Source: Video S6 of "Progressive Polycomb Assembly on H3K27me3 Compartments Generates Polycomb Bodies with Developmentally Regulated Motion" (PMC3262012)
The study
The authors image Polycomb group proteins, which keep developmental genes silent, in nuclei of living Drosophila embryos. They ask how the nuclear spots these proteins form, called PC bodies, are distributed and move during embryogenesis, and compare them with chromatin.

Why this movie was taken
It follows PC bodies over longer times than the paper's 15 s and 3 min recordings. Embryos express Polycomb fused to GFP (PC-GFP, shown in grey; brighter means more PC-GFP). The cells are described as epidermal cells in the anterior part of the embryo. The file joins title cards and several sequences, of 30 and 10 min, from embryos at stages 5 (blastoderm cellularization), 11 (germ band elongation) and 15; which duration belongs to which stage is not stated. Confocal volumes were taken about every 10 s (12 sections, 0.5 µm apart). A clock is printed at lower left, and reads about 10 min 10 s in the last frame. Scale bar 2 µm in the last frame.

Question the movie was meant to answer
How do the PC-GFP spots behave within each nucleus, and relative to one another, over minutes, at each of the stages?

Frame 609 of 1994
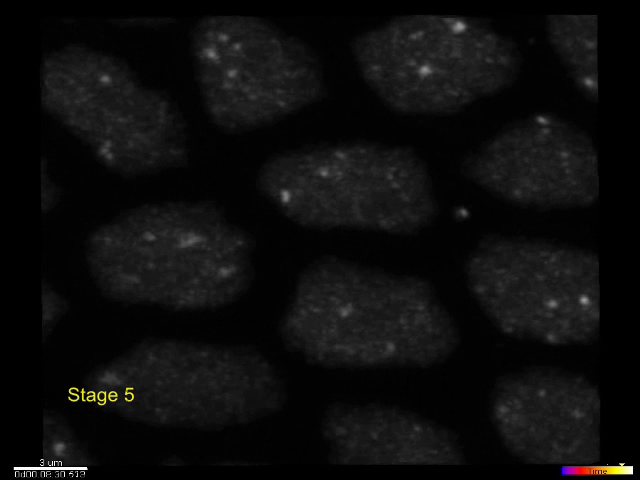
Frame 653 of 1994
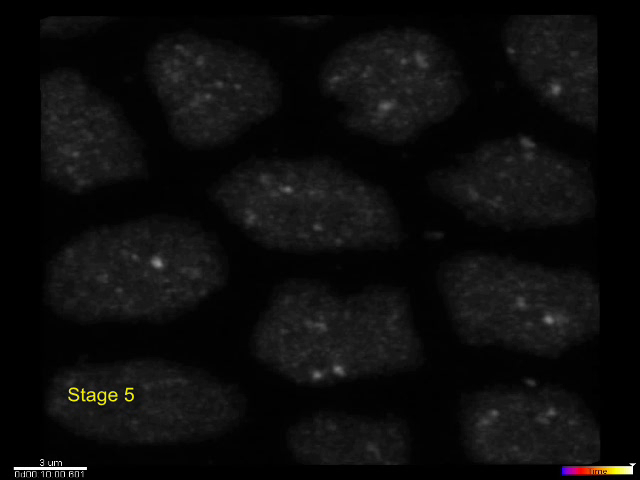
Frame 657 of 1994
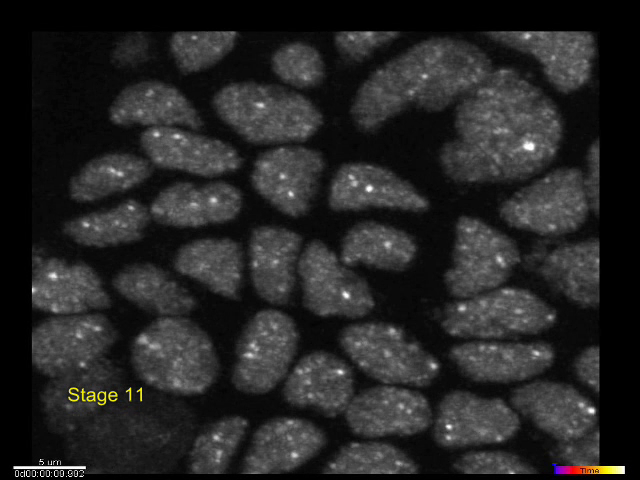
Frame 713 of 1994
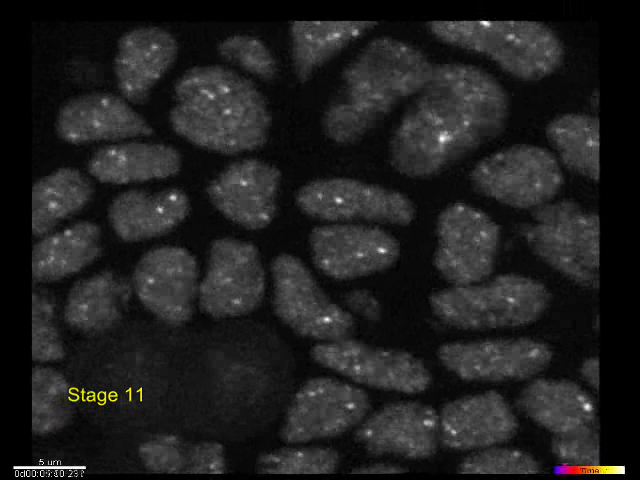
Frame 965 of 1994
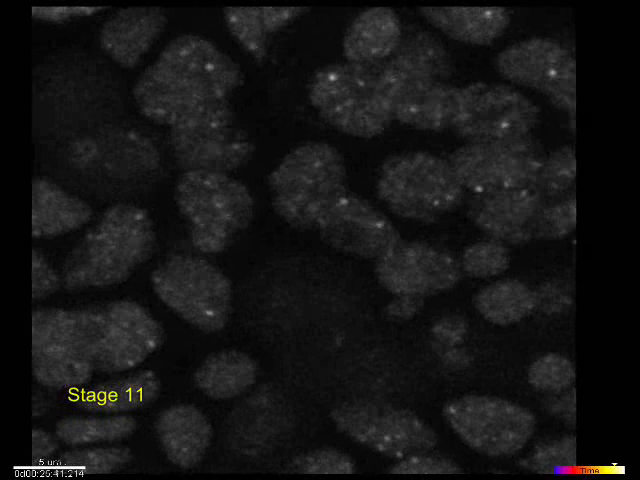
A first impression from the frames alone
Daughter nuclei regain the Polycomb pool before distinct bodies. The frames show small round daughters about as bright as interphase neighbours, or slightly brighter, by about 11 min. Their spots stand out only about half as much and still do at about 14-15 min. Polycomb is known to leave mitotic chromosomes largely and to return at exit. The inference is that nuclear import outpaces rebinding or clustering on targets, leaving an early G2 window with Polycomb present but little clustered. Bleaching alone cannot explain it because neighbours share the same exposure. Dense, small daughter nuclei could mask spots.

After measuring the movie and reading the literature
After division, Polycomb returns before its bright spots
In ten newly formed fly embryo nuclei followed after cell division, a gene-silencing protein refilled the nucleus within minutes, while the bright spots it forms came back more slowly; why is not tested.

When cells divide, Polycomb group proteins largely leave the chromosomes and must find their targets again. The first reader proposed that daughters regain the protein before its bodies. Several tests that this needs could not be run: lineage tracking, DNA or replication markers, true nuclear volume, FRAP in daughters. One check cut the claim down: compared with their own mothers, the PC daughters are not at half strength for long.

In the first stage 11 recording two cells lose their PC-GFP nuclei at about frames 677-705 and four daughters appear from about frame 733. At frames 789-853, 4 of 4 daughters have a nucleoplasm above all 111 control nucleus-frames and low relative spot contrast, 0.53-0.74. Daughter-sized discs in control nuclei have taller spots until about 16 min on the clock, but by 18-20 min absolute heights are about equal, so part of the late contrast gap is raised background and size. After bleach correction the pool is at 1.2 by 2-4 min, with top spots at 0.54-0.59; by 4-6 min the spots are at about 110% and 75% of the two mothers. The secure PC lag is therefore a few minutes, in two pairs, with the first two minutes near noise.

The PH-GFP movie S7 gives the stronger case. 6 of 6 tracked daughters begin with spots at about a quarter of control height while the pool is at 0.74-0.86 of control; at about 6-10 min they average 0.42-0.44. Nuclear area is near control. Against it: the gap narrows to 0.59-0.70 at the end, partly because controls bleach; 1 of 5 daughters followed to the end is near control level; one was dim and lost; and bodies in the dividing region had already weakened shortly before mitosis.

What is seen is an order: pool, then spots, in ten daughters from two embryos. The cause is inferred. The paper's FLIP shows exchange over tens of seconds, so fewer or weaker sites in a 2N, decondensing, replicating nucleus is more likely than slow rebinding alone. 'Early G2' is unsupported, because these cycles go from mitosis straight into S phase (established knowledge). The apparent PC-PH difference was not tested side by side.

The paper says only that mitotic cells lack PC bodies, data not shown. Its long time-lapse figure, S4, shows no division; several other figures were not opened. Mitotic dissociation is known, and mouse cells recruit less PRC1 to targets in G1. The 1998 embryo study most likely to hold this result could not be opened. I score it as a live case of a known kind.

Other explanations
1) Optics/volume: small dense nuclei and a projected stack mask spots. For: PC daughters are about 55% of control area and 1.3x brighter, and in late bins their absolute height equals size-matched discs. Against: earlier bins stay below the discs; in S7 area (1347-1490 vs 1466-1596) and pool are near control, yet spots are low. Nuclear depth and blur not tested. 20% as main cause.
2) Cell identity: dividing cells have weaker bodies anyway. For: PC mothers 0.71 and 0.95 against controls 1.0-1.1 at that time; PH nuclei in the dividing region fall to 69-75 (right side 102-108) in the minutes before division. Against: earlier PH nuclei there had 103-105 (right side 81-96). PH mothers were a regional sample, not linked to the six daughters. 15% overall; explains much of the later PC 'half'.
3) Slow rebinding or slow assembly. For: order of return. Against: FLIP exchange. No FRAP in daughters. 15%.
4) Bleaching/display scaling: shared by neighbours, and cannot move pool and spots in opposite directions; but the PH controls themselves fall from 69 to 38, which shrinks the late PH deficit. Under 3%.
5) Focus: outlines are sharp, but one PH daughter (seed 42) stayed dim (pool 7-11) and was lost, perhaps out of plane. Under 5%.

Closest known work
Nearest opened: PMC9837203 (passages). Mouse ES cells: PRC1 total levels constant through interphase, recruitment to promoters higher in S and G2 than in G1. Same idea of protein present but less on target early in the cycle; differs in species, sorted-cell ChIP, and presence of G1. 
PMC8426247 (passages): all PcG proteins studied dissociate wholly or partly from mitotic chromatin. PMC3527277 (passages): PcG proteins dispersed but partly retained in mitotic S2 cells. Neither gave return timing in the passages read. PMC13338358 (searched): no passage on mitosis.
Not openable: PMC2148446, Buchenau 1998, probably the true nearest; from memory, fixed fly embryos, PC/PH/PSC leave at prophase and return at telophase at different rates. PMC3337459, Fonseca 2012, and PMC3632093.
Left as new, if Buchenau does not report it: live timing of pool against spots in ten daughters.

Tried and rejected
A lasting intrinsic 'half contrast' for PC: rejected with mothers as reference. 'Early G2': rejected. Noise floor from mitotic cytoplasm: DoG maxima 4-13 against 11-15 in the newest daughters, so no spot rate can be claimed for 0-2 min. Daughter B was used only when clear of the 'Stage 11' label. A fifth small nucleus, E, cut by the frame edge, was also low (0.3-0.6) but not counted. Later divisions in the main movie (frames 853-977) were viewed, not measured. First S7 segmentation returned nothing, rerun in checks.

